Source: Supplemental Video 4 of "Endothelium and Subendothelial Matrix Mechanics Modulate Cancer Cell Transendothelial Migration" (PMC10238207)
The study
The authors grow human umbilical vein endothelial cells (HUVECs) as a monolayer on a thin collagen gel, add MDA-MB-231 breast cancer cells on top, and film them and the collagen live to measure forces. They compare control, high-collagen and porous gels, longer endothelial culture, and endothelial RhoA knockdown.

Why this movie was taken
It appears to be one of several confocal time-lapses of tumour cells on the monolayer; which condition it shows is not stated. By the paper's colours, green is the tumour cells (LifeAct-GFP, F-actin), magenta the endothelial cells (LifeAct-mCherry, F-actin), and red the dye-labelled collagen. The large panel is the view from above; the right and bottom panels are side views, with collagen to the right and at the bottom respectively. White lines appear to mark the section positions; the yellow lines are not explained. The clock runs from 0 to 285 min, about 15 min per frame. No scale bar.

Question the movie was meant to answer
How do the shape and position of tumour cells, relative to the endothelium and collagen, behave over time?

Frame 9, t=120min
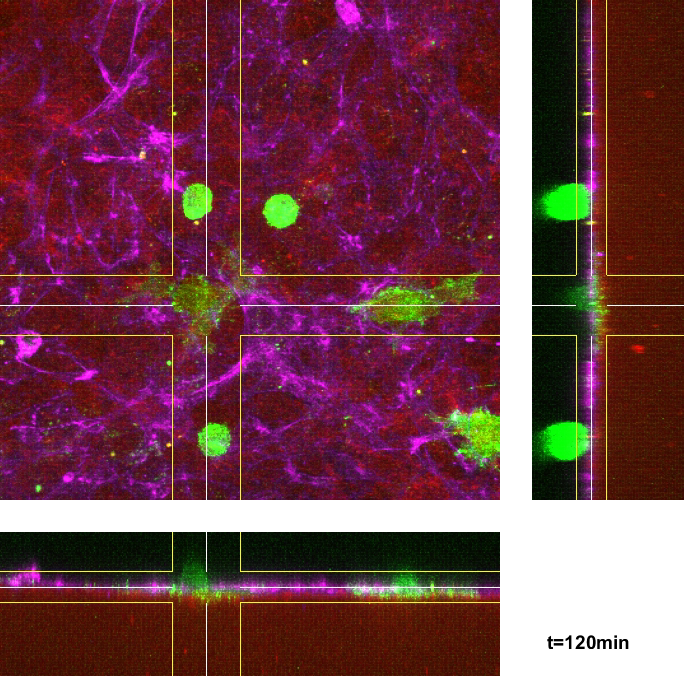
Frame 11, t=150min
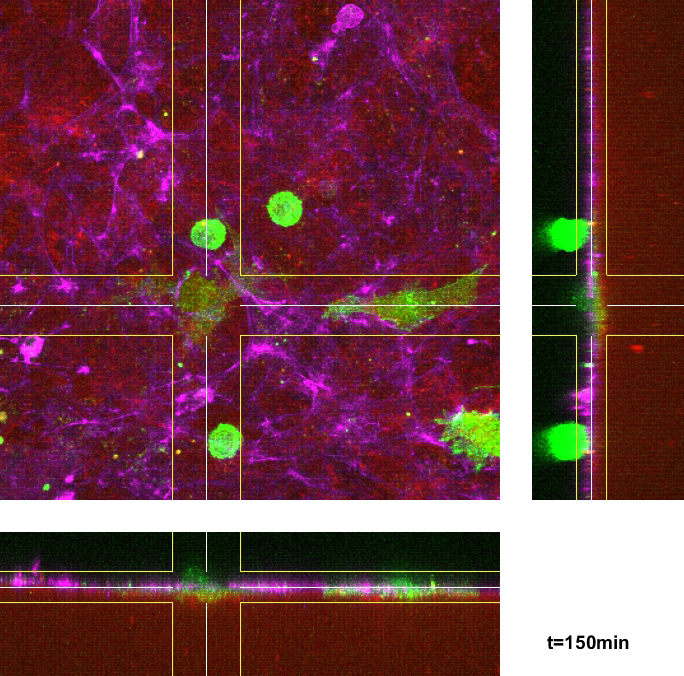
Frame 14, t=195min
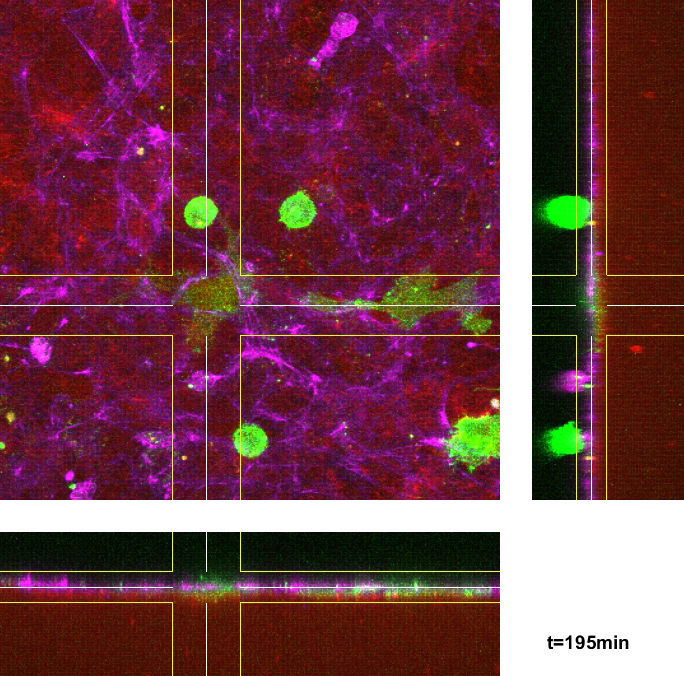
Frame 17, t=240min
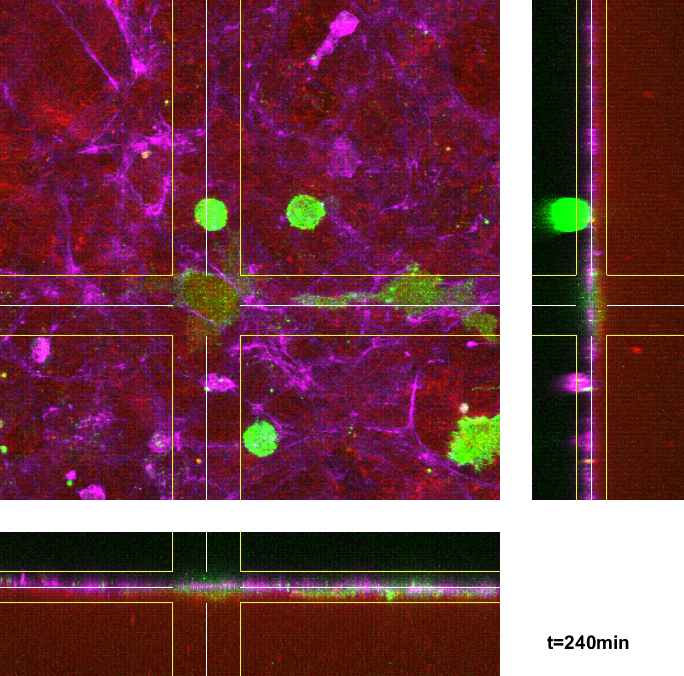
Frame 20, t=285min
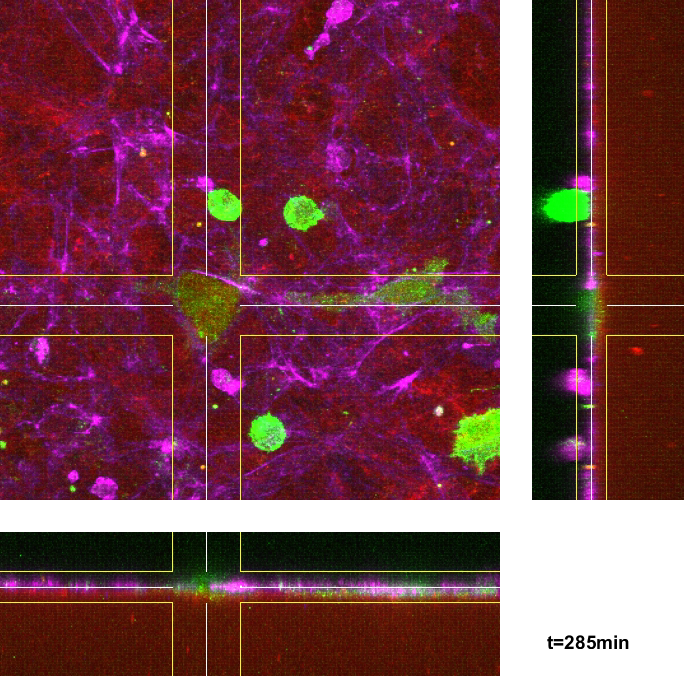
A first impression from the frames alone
Endothelial edge collapse coincides with new long actin cables toward the second invader. At 225 to 240 min the endothelial edge facing the spreader is a long, thin bundle. From 255 min it is shorter and thicker, and it collapses to a cluster by 285 min. Also from 255 min, long diagonal bundles become conspicuous on the other side, running toward the underside of the second invader. Known: actin cables assemble and align under tension. Inference: losing anchorage at one edge may shift load across the sheet, so two tumour cells several diameters apart become mechanically linked through the endothelium.

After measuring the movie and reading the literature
Vessel-lining cell edge lets go and realigns
In one event, the edge of the vessel-lining layer beside a spreading cancer cell let go, pulled back and swung round over about an hour while actin fibres behind it lined up parallel to it; nothing measured shows that this links two cancer cells.

One endothelial edge, in one movie, lets go of a tumour cell and reorients. The proposed link between two tumour cells is not supported: the tests it needs (traction, junction marker, laser cut, matched events) cannot be run here, and 0 of 4 comparable movies repeat the sequence.

In frames 13-15 the bright endothelial edge runs down to the left border of the spreading tumour cell. Between 210 and 225 min it separates. Its centre moves from x=444 to 401 px while the tumour cell's border stays in place. It shortens and thickens, but does not simply collapse: it turns from 89 to 26 deg and its summed signal rises. Red collagen signal ahead of it rises from 109 to 132 while a reference patch falls, as if collagen were uncovered or compacted.

Behind it, actin lines up. The corridor score towards the second invader is 4.6-22.3 through frame 16, then 31, 30, 51 and 54; sheet alignment reaches 0.41 on a 30 deg axis. The cable starts by 240 min, one frame after release and before the edge shortens, with a faint precursor in frames 15-16. Drift and brightness do not explain this; focus was not measured.

Several measurements weaken a special cause. Scores of 30 or more occur in 10% of random corridor-frames and 50 or more in 1.4%; similar onsets appear in 4 of 247 overlapping corridors. Among 49 separate tiles only the edge's own tile is flagged, at frame 16; the cable is not. Other patches align equally at other times. Strong cables are denser near tumour cells in only 2 of 5 movies. The second invader's area hardly changes.

Fig S18a appears to show this movie's central cell, in the high-collagen condition. The paper reports more endothelial F-actin there, which makes strong cables less surprising. Its crop excludes the event and ends at 210 min.

My reading (inference, about 0.6) is that an endothelial cell or small group lost contact with the spreader, retracted and reoriented. Whether edge and cable share a cell, and whether tension or release caused the alignment, is untested. Coincidental remodelling is the main rival (0.28); tumour-to-tumour coupling is about 0.07. The nearest opened paper, besides the source, shows stretched endothelium forming actin cables together with gaps (PMC8396467). Only the tumour-cell setting is left as new, in a single event.

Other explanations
1) Coincident routine remodelling of a contractile endothelium, about 0.28. For: cables and aligned patches form elsewhere; cables are not enriched near tumour cells in 3 of 5 movies; this is the high-collagen condition (Fig S18a match), which the paper reports as having more endothelial F-actin. Against: matching final axis and close timing.
2) Two tumour cells mechanically linked through the sheet, about 0.07. For: direction and order. Against: second invader's area stays 4359-4494 px in frames 15-20; red windows give mostly zero shift (coarse and mixed with magenta); 0 of 4 movies repeat it. The tests it needs - traction, junction marker, laser cut, matched events - cannot be run on these files.
3) Focus or display artefact, about 0.05. For: focus not measured. Against: real displacement, stable drift and brightness.
4) The second invader's own spreading aligned the fibres: not separable; within rivals 1-2.

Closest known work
PMC8396467 (opened by keyword): stretching endothelial monolayers makes parallel thin actin cables in the stretch direction, thicker ones at stretched junctions, stabilised about 10 min after stretch in controls, with more gaps. Same: fast endothelial cable formation together with gaps. Differs: imposed stretch, no tumour cells. Left as new: only the setting, release from a tumour cell's border, in one event.
PMC10238207 (source, opened): endothelial force, gap opening and closure; not this event.
PMC3933692 (not opened, abstract): contractile endothelial ring around a transcellular invasion pore. Differs: ring, one tumour cell.
PMC4776176 (not opened, abstract): endothelial leader cells joined by peripheral actin cables. Differs: wound migration.

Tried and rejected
Sheet tracking behind the edge: erratic shifts, correlation 0.33-0.57 in blue, unusable. Red-window tracking: mostly zero shift, but red contains magenta and perhaps fixed pattern, so it does not prove collagen was still. Side-panel focus test failed. First near/far cable count gave no output; rerun with the other movies at common image size. A white speck moves left (489 to 438 px, frames 15-20) with the retraction; what carries it is unknown.

